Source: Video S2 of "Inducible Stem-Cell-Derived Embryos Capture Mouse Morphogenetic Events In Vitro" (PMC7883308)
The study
The authors build embryo-like structures ("iETX embryos") from mouse embryonic stem (ES) cells, trophoblast stem (TS) cells and ES cells briefly induced with doxycycline to express Gata4, which stand in for extra-embryonic endoderm. A structure selected as well formed has an ES and a TS compartment, both wrapped in an outer visceral endoderm-like layer.

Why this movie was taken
To follow live the cells expressing Cerl, a marker of the anterior visceral endoderm. The structure was made with a Cerl-GFP reporter/tetO-Gata4 ES line, with GFP under the Cerl promoter. Panels: left, transmitted light; middle, GFP in grey; right, merge with GFP in green. Confocal imaging, one frame every 20 min; printed clock 00:00:00 to 27:40:00 (h:min:s). Scale bar 30 µm. The text says imaging began at day 3 of culture; whether this applies to this file is unsure. Compartments are not labelled in the frames.

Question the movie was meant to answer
Where are the Cerl-GFP cells, and does their number, brightness or position change over time, and if so how?

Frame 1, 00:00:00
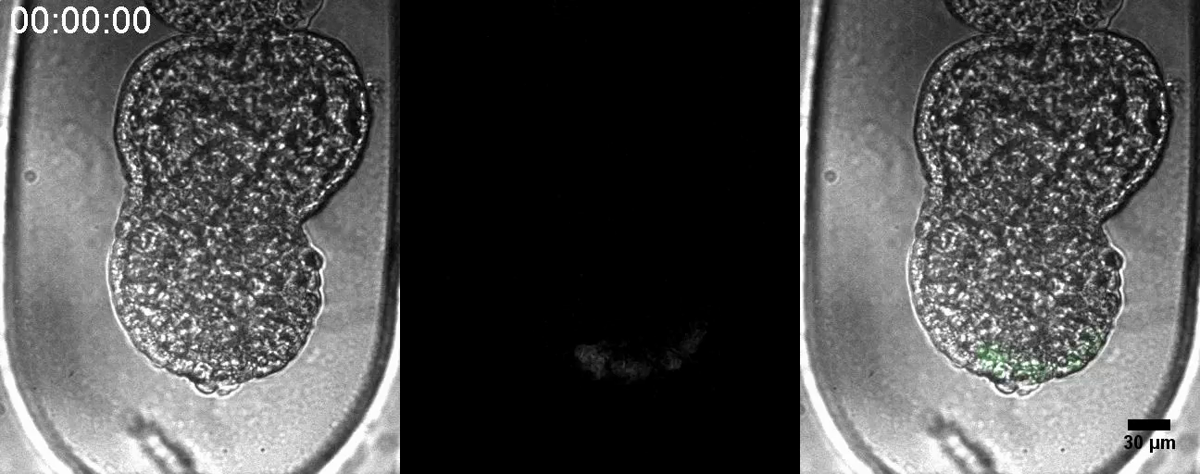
This embryo-like structure rebuilds the early post-implantation mouse embryo from three cell types: ES cells standing in for epiblast, TS cells for extra-embryonic ectoderm, and Gata4-induced cells that should form a visceral endoderm (VE)-like layer around both. In the mouse embryo, some VE cells at the distal tip switch on Cerl (Cerberus-like), a secreted Nodal and BMP antagonist. These cells and later-arising anterior VE cells move up one side toward the embryonic/extra-embryonic boundary, shielding the epiblast beneath from posteriorizing signals and so helping set the anterior-posterior axis. The movie asks whether Cerl-expressing cells here arise, persist and move similarly.

The structure already has two lobes joined at a waist, with an outer rim visible along much of its border. The Cerl promoter is already active, but weakly: GFP forms a dim crescent in or near the surface layer at the free tip of one lobe, reaching a little up one flank and brightest on the other side of the tip. That lobe is therefore probably the ES compartment, its pole matching the distal tip of an embryo, and the other lobe the TS compartment. The pattern resembles a distal VE-like state, slightly uneven, but one frame cannot show whether the cells are migrating.

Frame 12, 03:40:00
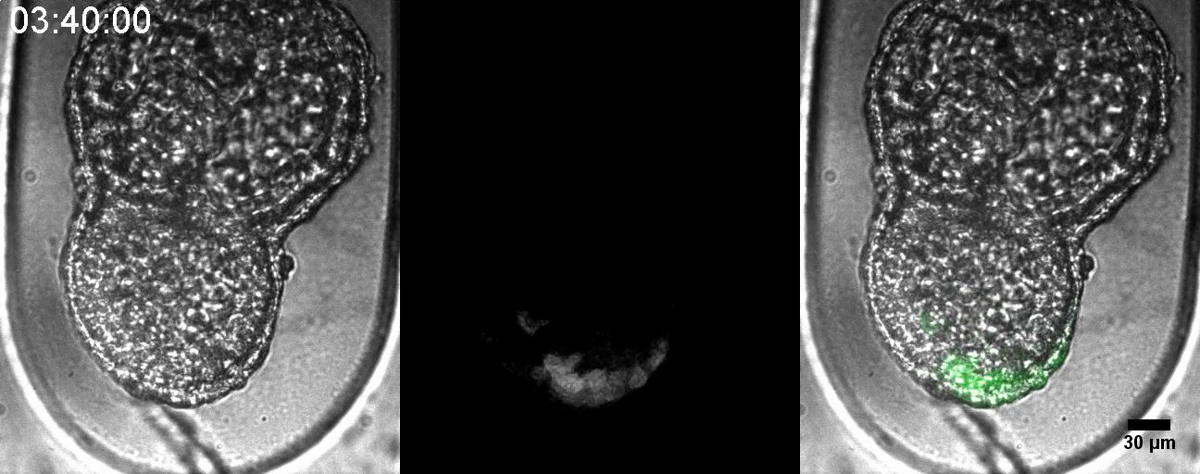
The VE-like cells at the tip of the presumed ES lobe are strengthening their Cerl state rather than migrating. Cerl-GFP climbs gradually from a dim crescent to a bright cap, in which patches of unequal brightness suggest individual cells or small clusters. Sustained promoter activity with accumulating, long-lived GFP probably explains most of this, although a change in focus could contribute.

The whole structure slides within its well, so position must be judged against the lobe itself: the cap still sits across the tip and reaches about as far up the same flank. A small, separate Cerl-positive patch, barely detectable at 01:00 and clear by 02:00, appears on the side away from that flank, nearer the waist, and persists. It is a cell newly switching on Cerl, a previously dim one, or one that a slow turn of the lobe brings into view; no cell is seen travelling there from the cap.

Meanwhile the lobe's bumpy surface smooths and a continuous outer rim becomes clearer, consistent with VE-like cells tightening into an epithelium, though focus also affects this contrast.

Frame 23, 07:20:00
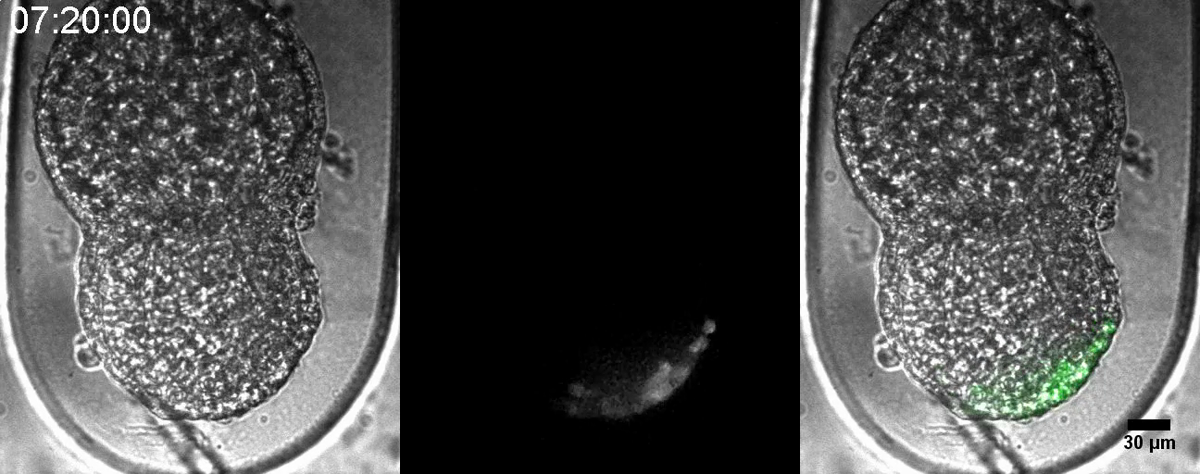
The whole structure is probably turning about its long axis, carrying its Cerl-positive cells round with it. The bright cluster at the tip and the separate patch nearer the waist both sweep toward the opposite flank, while the presumed TS lobe loses its sideways bulge. The turn is slow until 05:20, then abrupt: relative to the lobe, the patch crosses about 60 µm in the single step to 05:40 and hardly moves in the next. That is some 3 µm/min, far above the 0.12 µm/min measured for AVE cells in mouse embryos [PMC2914637], and the patch stays about as far from the tip. These cells are therefore not clearly advancing toward the boundary.

A cap centred on the axis would look much the same after a turn, so the Cerl domain is probably lopsided. The patch becomes two rounded spots by 06:40, perhaps by division or separation of neighbouring cells. The dimmer signal at 07:20 may reflect viewing angle or focus rather than lower Cerl expression.

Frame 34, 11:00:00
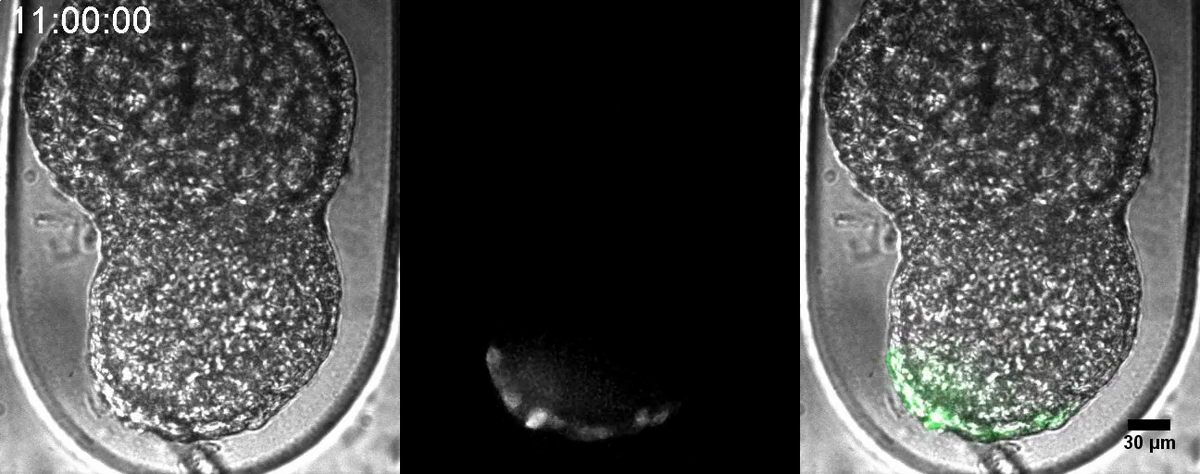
The structure is probably still turning about its long axis, so the Cerl-positive cells change flank without clearly migrating. From 07:20 to 08:40 the lopsided Cerl domain spreads as a dim haze across the lobe's face. By 09:40 its long arm lies along the opposite flank, where it then mostly stays and brightens. The presumed TS lobe regains a sideways bulge meanwhile, as a turn of the whole body would produce. Fading of some cells while others switch on Cerl could contribute, since a small cluster remains on the original side of the tip.

The arm reaches some 65 µm above the tip at both ends of the interval, so Cerl cells have not advanced toward the boundary. The ES lobe looks slightly longer, through growth or tilt.

Signal recovery by 11:00 supports viewing angle or focus as the main cause of the earlier dimming. The Cerl state therefore persists as an asymmetric, distal domain.

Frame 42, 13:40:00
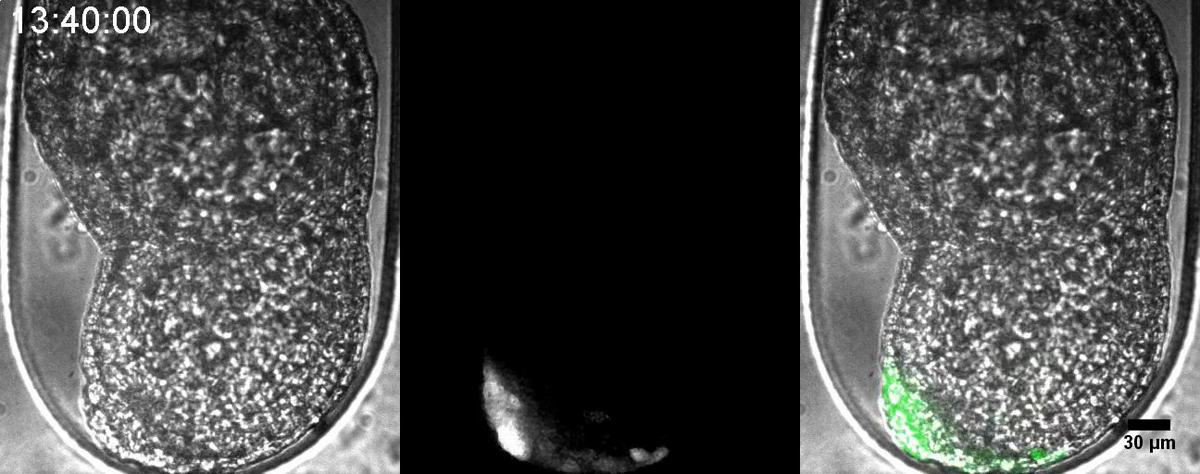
The Cerl-positive cells gather more strongly along one flank of the presumed ES lobe, and for the first time their domain reaches modestly further from the tip. At 11:00 its upper end is a rounded cell some 65 µm above the tip; by 13:20-13:40 a tapering stretch of dimmer cells ends about 85 µm above it. The lobe lengthens too, so the gap to the waist stays near 70 µm. Stretching with the tissue, newly activated Cerl or slight rotation could each explain this; no cell can be followed migrating. GFP brightens there, mostly after 12:20, while haze over the lobe's face fades, as turning the domain edge-on or cells clustering would produce. A small cluster persists across the tip.

The lobe also widens by about 15%, and the waist flattens on the side without the Cerl arm. Proliferation probably contributes, but settling against the well could reshape it as well.

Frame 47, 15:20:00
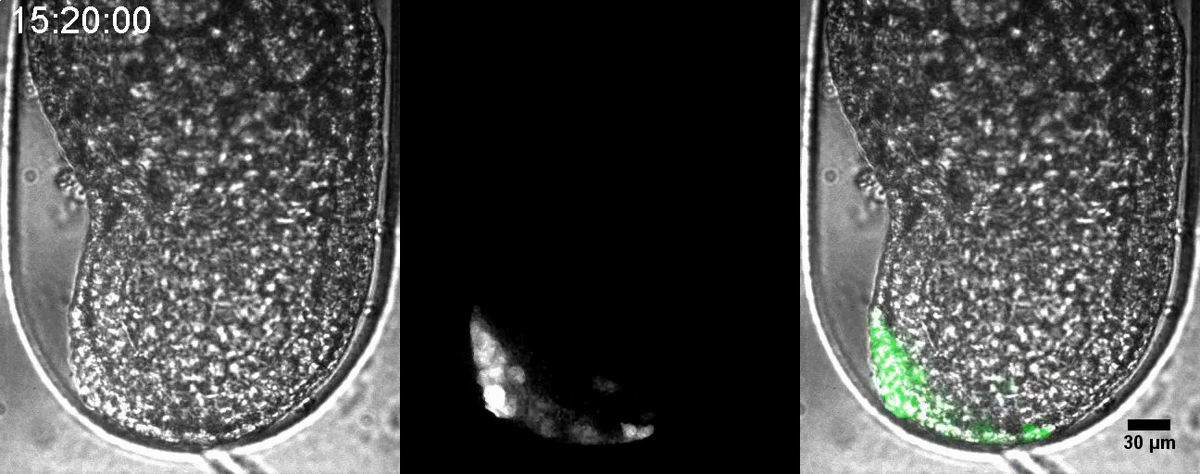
The Cerl-positive cells hold their place as one lopsided domain, and the arm along the flank shifts modestly toward the waist. Its upper end goes from about 85 to 95 µm above the tip while the presumed ES lobe hardly lengthens, so the gap to the waist may narrow by about 10 µm. The brightest cell rises by a similar amount relative to the small cluster across the tip, mostly by about 14:40, so the arm moves as a block rather than sending out a leading cell. Collective migration is possible, but a tilt of the lobe by a few degrees would do the same. The larger jump after 15:00 carries the whole domain together and is not migration.

The arm also resolves into rounded, unequally bright cells, one lying beside the main file, and a faint patch on the lobe's face becomes clearer. Cerl promoter activity probably differs between neighbouring VE-like cells, although sharper focus could also reveal existing differences.

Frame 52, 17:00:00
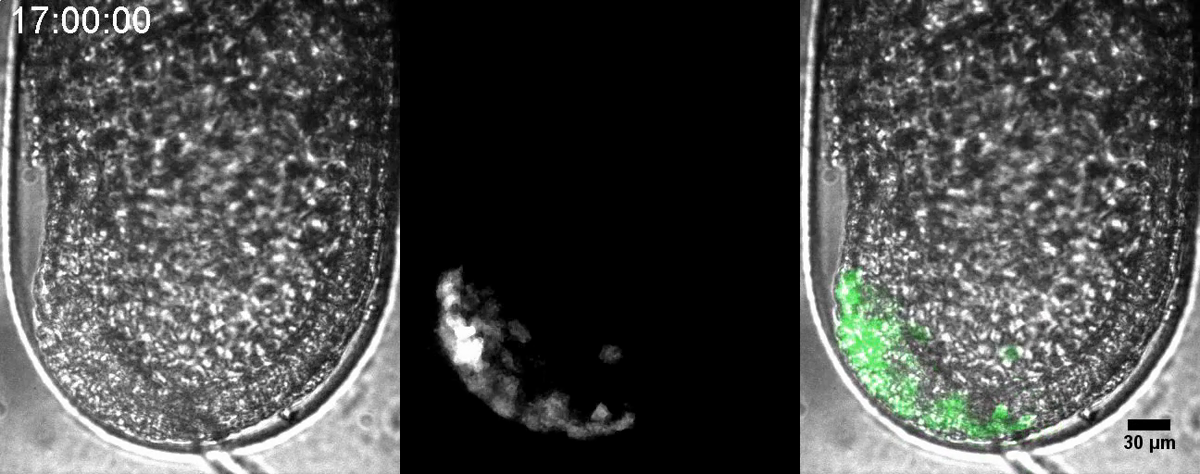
The Cerl-positive cells now reach closer to the waist, but the lobe carries much of this move. The arm's upper end rises from about 95 to 120 µm above the tip: it barely moves until 16:00, creeps until 16:40, then jumps nearly 20 µm in 20 min. An isolated Cerl-positive cell on the lobe's face shifts by a similar distance in that last step, so the whole lobe probably tilts or turns. The slower rise before the jump, when that cell hardly moves, leaves room for modest migration along the flank.

The domain also broadens from a narrow file into a band several cells wide, nearly continuous with the cluster at the tip. Spreading VE-like cells or stronger Cerl activity could explain this, as could seeing the domain more face-on or in better focus. The presumed ES lobe meanwhile bulges about 25 µm toward the well wall on the Cerl side and the waist becomes shallower, making the remaining distance to the boundary uncertain.

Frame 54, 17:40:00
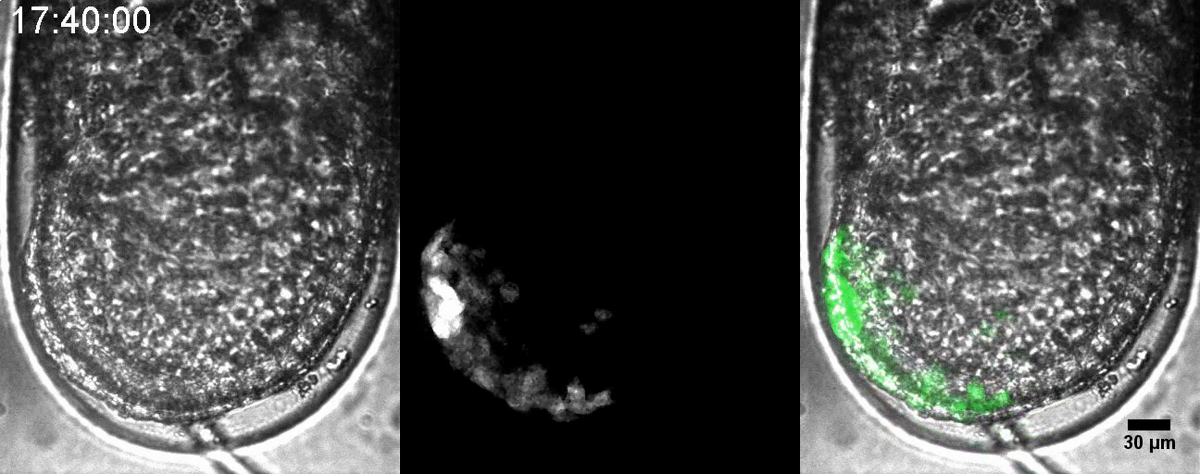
The Cerl-positive cells shift again mainly because the presumed ES lobe turns or tilts. By 17:20 the bright file, the isolated cell on the face and the cluster near the tip all move together, while the tip lifts from the well wall; then movement slows. The arm now ends about 140 µm above the tip, up from 120. Its upper end still gains roughly 10 µm after 17:20 while the tip cluster hardly moves, and its foremost cell looks more tapered. Cell elongation or slow migration is possible, but further tilt could do the same.

The isolated Cerl-positive cell probably divides: one rounded spot becomes two smaller, dimmer ones by 17:20, which stay about 14 µm apart. A dividing cell would pass its GFP to both daughters, although rotation could also separate two overlapping cells.

The outer rim now looks like a distinct layer, and the brightest Cerl cells lie along it, supporting a VE-like identity.

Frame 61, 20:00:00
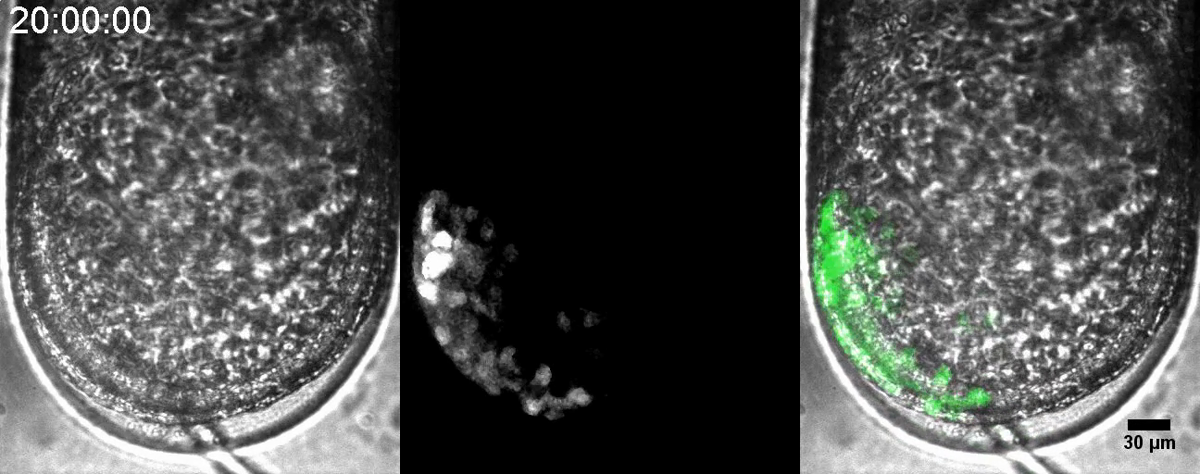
The Cerl-positive cells now give the clearest sign yet of collective migration toward the extra-embryonic side. The arm's upper end rises from about 140 to 165 µm above the tip, mostly between 18:20 and 19:20, and the brightest cells climb about 30 µm. Neighbouring dimmer cells rise too, while the isolated pair on the lobe's face and the cluster near the tip gain almost no height, and the unlabelled tissue of the same flank hardly rises, so this is not a simple slide of the whole lobe. The climb averages some 10-13 µm/h, the same order as the roughly 7 µm/h measured for AVE cells in embryos [PMC2914637]. A slight in-plane turn may still contribute, because the tip cluster shifts about 14 µm toward the arm.

The brightest mass separates into three rounded spots, and the domain looks more granular, as rearranging or dividing cells would produce; focus could contribute.

The ES lobe fills more of the well, and the gap at the waist closes by 18:40, probably through growth or settling, so arrival at the compartment boundary cannot be judged. Meanwhile an oval body ringed by a dark band becomes clearer inside the tissue near the former waist, on the Cerl-negative side. It could be a cavity, a compact cell mass or part of the TS compartment.

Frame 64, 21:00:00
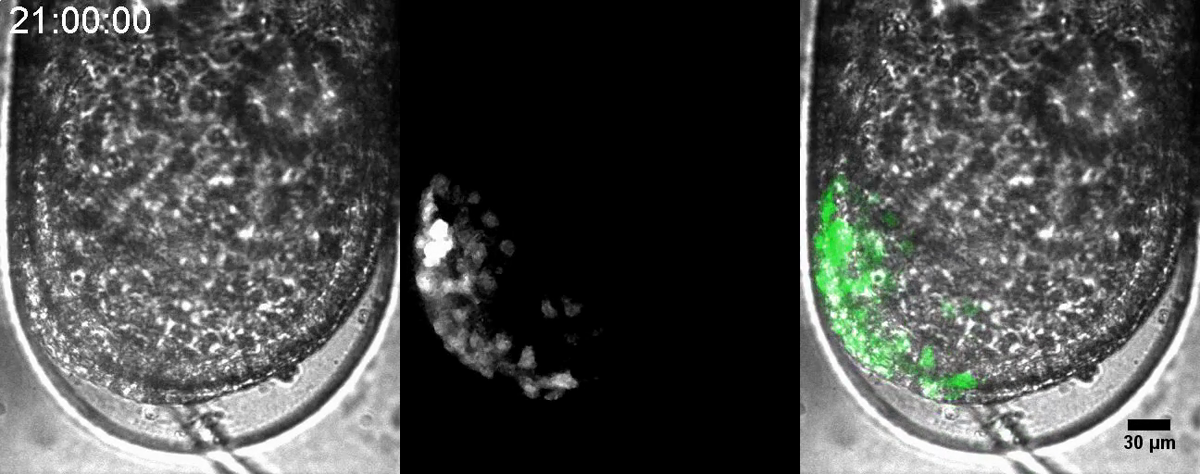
The Cerl-positive cells pause: this hour adds no clear migration to the climb seen before 20:00. The arm's upper end rises about 10 µm toward the extra-embryonic side, but the pair on the lobe's face, the cluster near the tip and the tip itself rise by similar amounts, so the arm still ends roughly 165 µm above the tip. Most of the common shift comes after 20:40, as the tip pulls off the well wall. The pair and tip cluster also shift 10-15 µm toward the Cerl flank, so the lobe probably tilts or turns.

Within the domain, neighbours still rearrange: the brightest cells merge into one elongated mass by 20:20-20:40, then look lobed again. Separate dim cells stand out along the inner edge, through loosening or better focus.

On the opposite flank the freed surface shows a distinct rim without GFP, consistent with a VE-like layer continuing there as Cerl-negative cells. A small bleb appears on it by 21:00, perhaps a shed cell.

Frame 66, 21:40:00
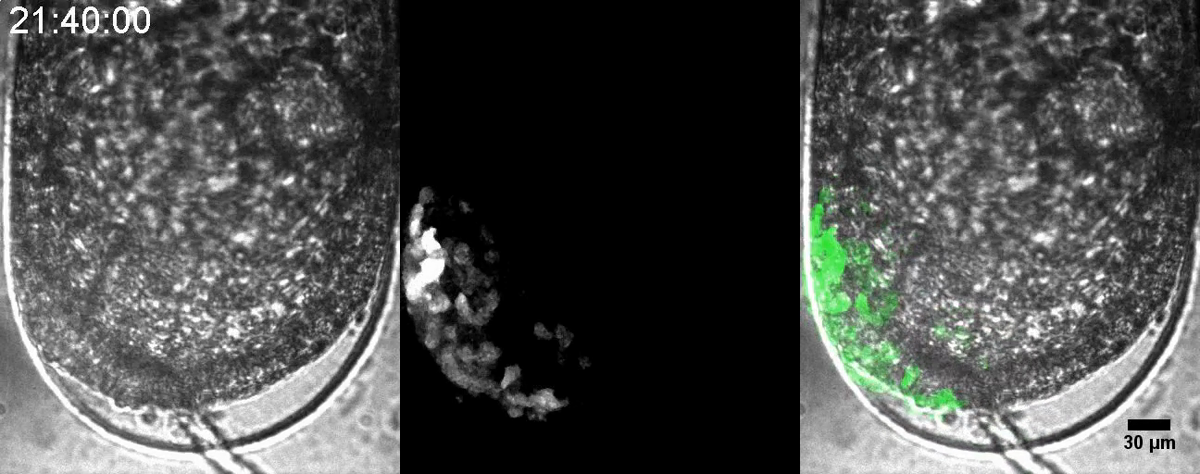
The Cerl-positive cells hold their position on the flank, and the lobe beneath them hardly moves. They barely shift up to 21:20. The joint shift of about 10-15 µm in the fluorescence at 21:40 is not movement of the tissue: the lobe and well stay in place in transmitted light, and some signal falls over the well wall, so the two images are out of register. The arm still ends about 165 µm above the tip once this is allowed for, so the pause in migration continues.

Within the domain, neighbouring cells probably rearrange. The compact, brightest mass lengthens along the flank from about 35 to 50 µm and separates into two parts, the lower one reaching the outer surface of the domain. Some dimmer inner cells gather into a curved group. Sliding within the epithelium would explain this, but focus could too, as the clear rim also blurs by 21:40.

The bleb noted at 21:00 is gone by 21:20 with no obvious detached cell nearby, so a transient bleb or debris is likelier than a shed cell.

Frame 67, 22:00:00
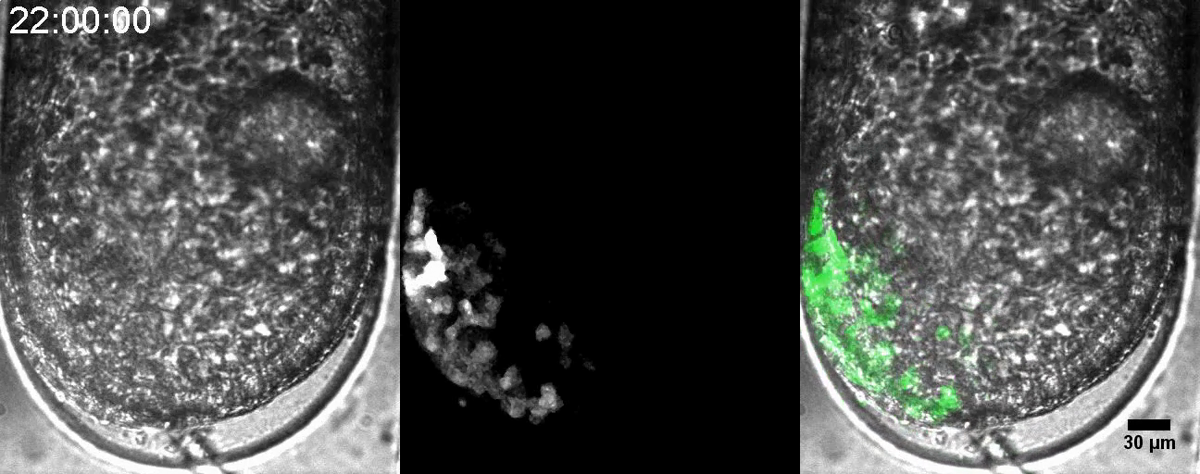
The Cerl-positive cells hold their position on the flank, so the pause in migration continues. The arm's upper end, the brightest cells, the pair on the lobe's face and the cluster near the tip all stay where they were relative to each other, and the signal again lies within the lobe's outline. The well and the lobe now shift together in transmitted light, by the same amount as the fluorescence did at 21:40; this is a change of view, not tissue movement. The arm still ends about 165-170 µm above the tip.

The two parts of the brightest mass touch again, so it remains open whether they have separated for good. Dimmer cells between the arm and the tip stand out as more separate, rounded cells, but the tissue texture sharpens at the same time, so refocusing probably explains much of this.

The presumed ES lobe narrows its gap with the wall near the tip by only a few µm. The layered border along the Cerl flank is in focus again, and the Cerl-positive cells lie in or close to it, supporting a VE-like identity.

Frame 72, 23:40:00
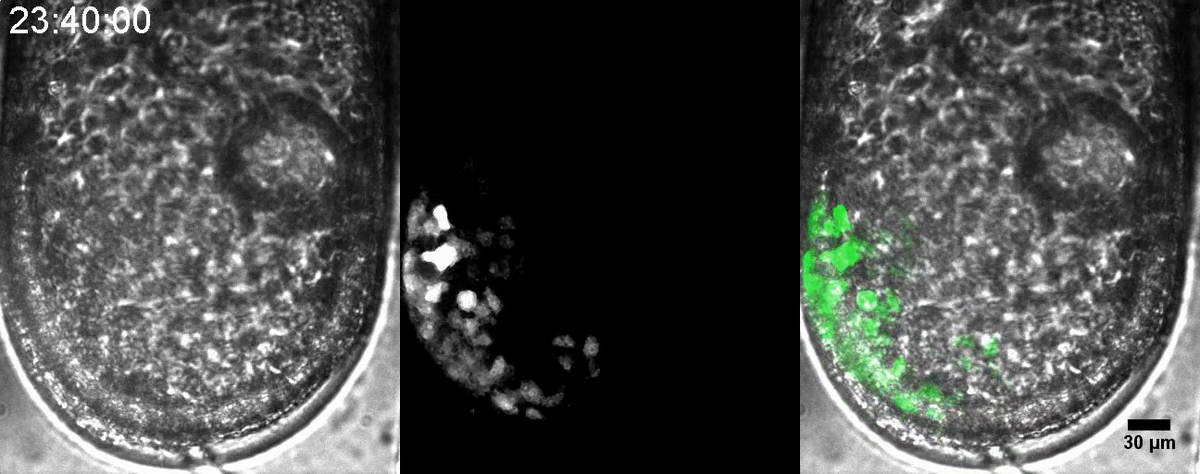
The brightest Cerl-positive cells resume a climb toward the extra-embryonic side, probably by migrating within the epithelium. They rise about 13-19 µm, roughly 10 µm/h, a rate like that of AVE cells in embryos (about 7 µm/h [PMC2914637]). Unlabelled tissue at the same level stays nearly level and the distal tissue moves some 10 µm the other way, toward the wall, so tilt or stretching of the lobe is a weaker explanation. The domain's leading edge does not advance, so the bright cells are catching up within it. The tip also bulges as the presumed ES lobe nearly closes its gap with the wall, so the arm's greater distance from the tip, about 175 µm, is not migration.

Cells of the tip cluster shift about 12 µm toward the Cerl flank. On the lobe's face, the pair moves away from the arm and is joined by two dimmer Cerl-positive spots, so four stand there by 22:20 and persist. New Cerl expression, division or cells turning into view could explain this.

The brightest mass separates by 22:20 into two bodies that stay apart. A dim cell on the domain's inner side brightens from about 23:00 and is compact and round by 23:40. Rising Cerl promoter activity or mitotic rounding could explain this, as could focus; no division is seen.

